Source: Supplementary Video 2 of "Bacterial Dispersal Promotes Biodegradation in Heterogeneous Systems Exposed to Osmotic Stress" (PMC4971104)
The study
The authors inoculate the soil bacterium Pseudomonas putida KT2440 at one point in small wells containing benzoate medium, and test how substrate diffusion, the bacteria's own dispersal and dispersal along glass fibre networks affect benzoate breakdown at different salt levels.

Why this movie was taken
Population spread may come from growth, passive transport or motility. This movie shows a non-flagellated isogenic mutant in the set-up that allows diffusion and dispersal (0.3% agar, no fibre network), without added salt (osmotic potential change 0 MPa). A companion movie shows the flagellated wild type. In the paper's microcosms, 0.2 µl of dense suspension is injected by needle into the agar at the well centre. The movie is built from 49 images at 30 min intervals, about 24 h in all; the file repeats images. Single greyscale panel; no marker, clock or scale bar is visible in the frames supplied. The imaging method and the time of the first image after inoculation are not stated.

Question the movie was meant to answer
Does the area occupied by a population of cells without flagella change over about a day in soft agar, and if so, how and where?

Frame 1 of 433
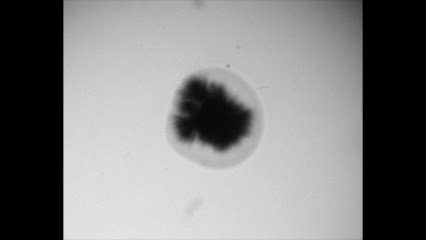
The system is a dense population of *Pseudomonas putida* KT2440 lacking flagella, placed at one point in soft agar with benzoate as the substrate. Wild-type cells swim through the water-filled pores of such agar with a tuft of polar flagella, and can follow the gradients their own consumption creates. These mutants cannot swim. Benzoate and oxygen can still diffuse to them, and KT2440 is known to break benzoate down through catechol to central metabolism, so the cells can probably grow where they sit. The experiment therefore asks how far growth, with daughter cells pushing outward, and passive transport can enlarge the occupied area.

At this first image, the inoculum is one compact, nearly opaque mass, presumably because packed cells block the transmitted light. Its lobed, feathery edge probably records how the injected suspension was forced into the gel, since growth before imaging cannot be excluded. A much fainter, smooth-edged zone surrounds the mass, wider on some sides than others. It could be a thin layer of cells, or liquid or deformed agar left by the injection; one frame cannot decide. Beyond its border no population is apparent, though sparse single cells would escape detection. This outline is the baseline for any spread.

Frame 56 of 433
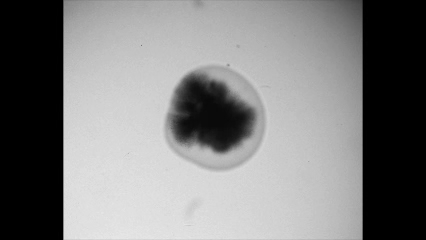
Over roughly 3 h, the non-flagellated population enlarges only slightly and keeps its shape, as expected for cells that push outward by growth or are carried passively over short distances. The dense mass creeps into the surrounding faint zone, most strongly along the flank where that zone is narrowest, and its margin becomes softer and more granular. Deeper parts of the mass and one lobe let through slightly more light, so part of this spread may be loosening or settling of packed cells, not new biomass.

The faint zone widens by about 5% in diameter, fastest at first, and its border develops a darker, sharper rim, while the middle of the zone hardly changes. Cells at the rim would meet benzoate and oxygen diffusing in first, so a thin layer of cells dividing there is possible. Early widening that slows could equally be liquid soaking into the gel after the injection, and stray specks in the agar blur meanwhile, so a focus change may contribute to the rim. No population is visible in the agar beyond the border.

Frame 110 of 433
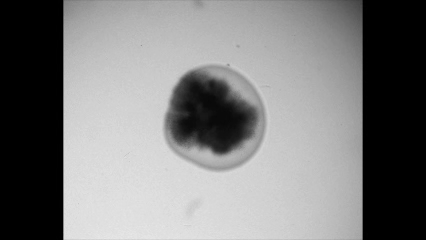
The non-flagellated population is changing mainly inside its existing outline. Over another 3 h or so, to about 6 h, the outer border advances barely at all, while the rim just inside it becomes darker and broader and the rest of the faint zone begins to dim by a few percent. This is what cells dividing in place would produce if they use benzoate and oxygen arriving from the surrounding agar but cannot swim away from their neighbours. It supports the thin-layer-of-cells reading, though a change in the gel's refraction at the border is still possible.

The dense mass creeps outward all round, its granular margin blurs and the narrow cleft in one flank partly fills in. Its outer lobes block more light than before, but a patch deep in its interior now lets a little through, so packed cells there are probably loosening, settling or being displaced. Lysis of starved core cells is possible but untested here. No population appears in the agar beyond the border, so nothing yet suggests longer-range dispersal.

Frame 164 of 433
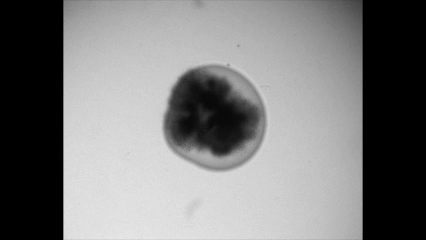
The non-flagellated population is probably growing in place: between about 6 and 9 h its outer border hardly moves, while the faint zone inside it darkens throughout and the dense mass spreads into it. The clearest part of the zone falls from about 86% to 80% of the brightness of the agar, and the dimming stops at the border. A glow or shadow from the mass would not be cut off there, so sparse cells multiplying inside the zone are the likelier cause, although a change in trapped liquid or gel is not excluded. On the flank where the zone is narrowest, semi-opaque growth almost reaches the border, and the lobe opposite also edges toward it.

Along the granular margin, small dark specks become more distinct, and one lying apart in the faint zone stays put as it darkens. They are probably clumps or microcolonies: daughters of a trapped cell that cannot swim would pile up beside it. Drifting focus could contribute.

Deep in the mass, a light-transmitting patch opens and gains contrast, so packed cells there are probably settling or being displaced; lysis in an oxygen-poor core remains a guess. No expanding front appears in the outside agar.

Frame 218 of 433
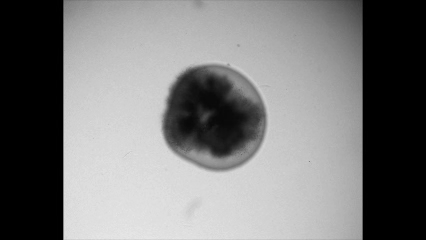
The non-flagellated population is now pushing into its border where the dense mass already lay closest, while the rest of the outline stays nearly fixed. Between about 9 and 12 h, semi-opaque growth on the narrow flank gradually replaces the smooth rim with a ragged, granular edge that bulges very slightly into the agar, and faster than in the preceding 6 h. The opposite lobe also spreads until its diffuse edge meets the rim. Cells there are probably dividing on benzoate and oxygen from the fresh agar, with daughters squeezed into neighbouring pores; passive creep alone would hardly speed up.

The faint zone keeps dimming right up to its border, to about 70% of the agar's brightness even where it is clearest, as sparse cells multiplying within it would produce. More dark specks become distinct beside the lobes without travelling, which fits microcolonies. The light-transmitting patch inside the mass keeps widening, so cells there are still thinning, by displacement, settling or possibly lysis.

One isolated speck in the outside agar sharpens again, but it was already dark in the first images and had faded since. That marks debris passing through focus, not a growing microcolony, and focus may also help the inner specks stand out.

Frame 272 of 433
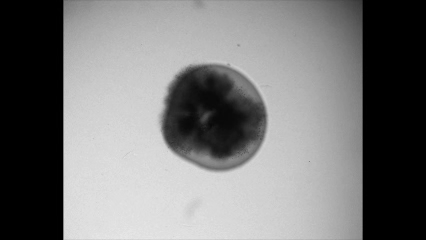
The non-flagellated population keeps spreading only by short-range growth or creep, steadily from about 12 to 15 h. On the narrow flank, the ragged edge pushes about 2% of the population's width farther into the agar and roughens a longer stretch of border. This fits daughter cells being squeezed into adjacent pores, where benzoate and oxygen have been less depleted. The opposite lobe fills more of the space up to the rim, yet the border there stays mostly smooth and hardly bulges.

Beside the lobes, dark specks become more numerous and distinct without travelling away, as expected of microcolonies from trapped cells. The inner light-transmitting patch gains only a little more contrast and levels off, so thinning there is ending or is now balanced by growth.

Elsewhere the faint zone goes on darkening, from about 70% to 64% of the agar's brightness at its clearest, while its border stays fixed. Sparse cells multiplying inside a confined layer or injection pocket would do this: the space fills, but its edge does not move. Agar just beyond the border stays as bright as before, and no population front appears there.

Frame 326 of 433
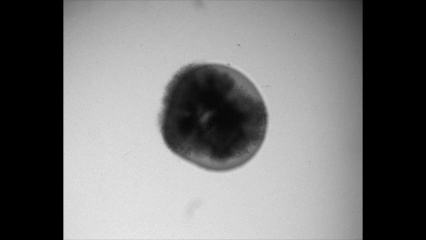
The non-flagellated population keeps filling its outline and advancing by short steps, with little change of pace from about 15 to 18 h. On the narrow flank, the ragged edge moves slightly farther into the agar. The opposite lobe darkens up to the border, where the smooth rim begins to blur and may bulge by a hair. That matches the earlier sequence on the narrow flank: dense cells reach the border, then daughters are probably squeezed into the pores beyond. Passive creep could look similar.

Gaps between lobes let through less light, and the inner light-transmitting patch, which had stopped gaining contrast, is now slightly dimmer. Lighting beside the population is steady, so cells are probably beginning to accumulate above, below or within the patch faster than they thin.

The remaining faint zone darkens further, to a little under 60% of the agar's brightness at its clearest, again only up to its fixed border, as growth confined inside it would do. Specks beside the lobes become more numerous and stay in place, as trapped microcolonies would. No front appears beyond.

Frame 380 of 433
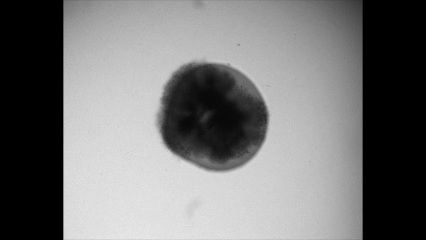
The non-flagellated population continues its slow local expansion from about 18 to 21 h, mainly where dense cells already touch the border. On the narrow flank the ragged edge advances by one to two percent of the population's width, and its granular fringe now protrudes more clearly past the end where it meets the smooth rim. The opposite lobe blurs a longer stretch of border and bulges slightly, which firms up the hint in the last interval. Growth probably squeezes daughters into adjacent pores facing less depleted agar, though passive creep remains possible.

The inner light-transmitting patch shrinks and dims further and nearby gaps darken, so cells are probably accumulating or shifting back over that region. This argues against continued thinning or lysis dominating there. The remaining faint zone darkens too, to about 52% of the agar's brightness at its clearest, so cells are probably still multiplying across the whole enclosed area and not only at the two advancing edges.

Specks beside the lobes keep their places, so no cells seem to leave by swimming. The border next to the remaining clearer zone stays almost fixed, and no front appears in the outside agar.

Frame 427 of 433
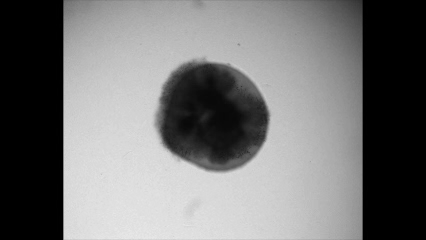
The non-flagellated population ends the day, from about 21 to 23.5 h, still advancing by short steps where dense cells meet the border. On the narrow flank the ragged edge and its granular fringe move slightly farther into the agar. The opposite lobe, which had only blurred the border, now roughens it with small grains and bulges a little more, repeating what happened earlier on the narrow flank. Beyond the narrow flank's other end, where specks have reached the rim, the border also roughens and a small fuzzy tuft projects, a third site of the same kind.

Passive relaxation of the injected suspension should only slow with time, yet the narrow flank crept least from about 3 to 9 h, then sped up and has nearly kept that pace. That favours growth squeezing daughters into adjacent pores, although creep cannot be excluded. The inner light-transmitting patch dims further under steady local lighting, consistent with cells accumulating over it.

The remaining zone darkens to about half the agar's brightness behind its smooth, almost fixed border, and no front appears outside. Over about a day, then, these cells mostly fill the original outline and enlarge it only slightly and locally, as expected without swimming; sparse escaped cells would go undetected.

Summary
The non-flagellated *P. putida* cells begin as a compact, nearly opaque mass inside a smooth-edged, faint zone. They cannot swim, so they can spread only by growth, probably on benzoate and oxygen diffusing in, and by passive movement. Over the first 6 h the outline widens by about 7% in diameter, mostly early, while the mass creeps outward. By about 12 h dense cells on the narrow flank reach the border and make it ragged. From 12 to 18 h they push slightly into the agar there, and the opposite lobe fills the space up to its rim. By about 23.5 h that lobe and a third short stretch also roughen the border.

Meanwhile the faint zone darkens steadily, from about 90% of the agar's brightness to about half even where it is clearest, while agar just outside does not change. Because the darkening stops at the border, it is probably sparse cells multiplying inside a confined space, not light scattered from the mass; a change in trapped liquid or gel could contribute.

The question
Yes, the occupied area changes, but only locally. The dense area grows about 2.3-fold (frames 1 to 427), two thirds to four fifths of it by filling the original outline. The whole outline gains a quarter to a third in area, depending on where the edge is drawn. Nearly half of that is early, smooth widening (frames 1 to 110), which may be passive. Most of the rest is short-range advance where dense cells touch the border: the narrow flank from frame 218, and the opposite lobe by frames 326 to 427. No front enters the outside agar.

In the companion wild-type movie a similar mass and zone are present at the start, but a dark front leaves the zone at about 4 to 5 h, reaches about twice its radius by 9 h and darkens the whole field by about 15 h. The contrast fits flagella as the cause of long-range spread, but it rests on one movie of each strain. Growth is the likely motor of the mutant's local spread, yet darkness is not a cell count and creep remains possible.

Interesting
1. The border roughens only where dense cells reach it. It may be the wall of an injection pocket that cells must fill before entering the gel; in the wild-type movie the same kind of border stays visible in place after the front has crossed it. Moderately sure. Tracer beads and a fluorescent strain, imaged by confocal microscopy, would locate gel and cells; injecting killed cells would isolate passive spread.

2. A light-transmitting patch opens inside the mass until about 14 h, then loses nearly half its brightness by the end, although local lighting is steady. Cells may thin by settling or displacement, then growth above or below may cover it. In another study, a model of non-motile colonies in soft agar predicts that once diffusion limits growth only peripheral cells grow (PMC5549765), so a starved interior is plausible. Unsure, since depth also matters. Confocal stacks with live/dead stain and oxygen sensors would separate settling, lysis and regrowth.

3. Dark specks beside the lobes appear and sharpen without travelling. They are probably microcolonies from trapped cells, which would make the margin a collection of clones. Moderately sure; aggregates or crystals could look similar, and debris in the agar fades and sharpens over the same hours, so drifting focus contributes. Mixing two differently labelled non-flagellated strains would test this: microcolonies should be single-label, and a growth inhibitor should stop them enlarging.

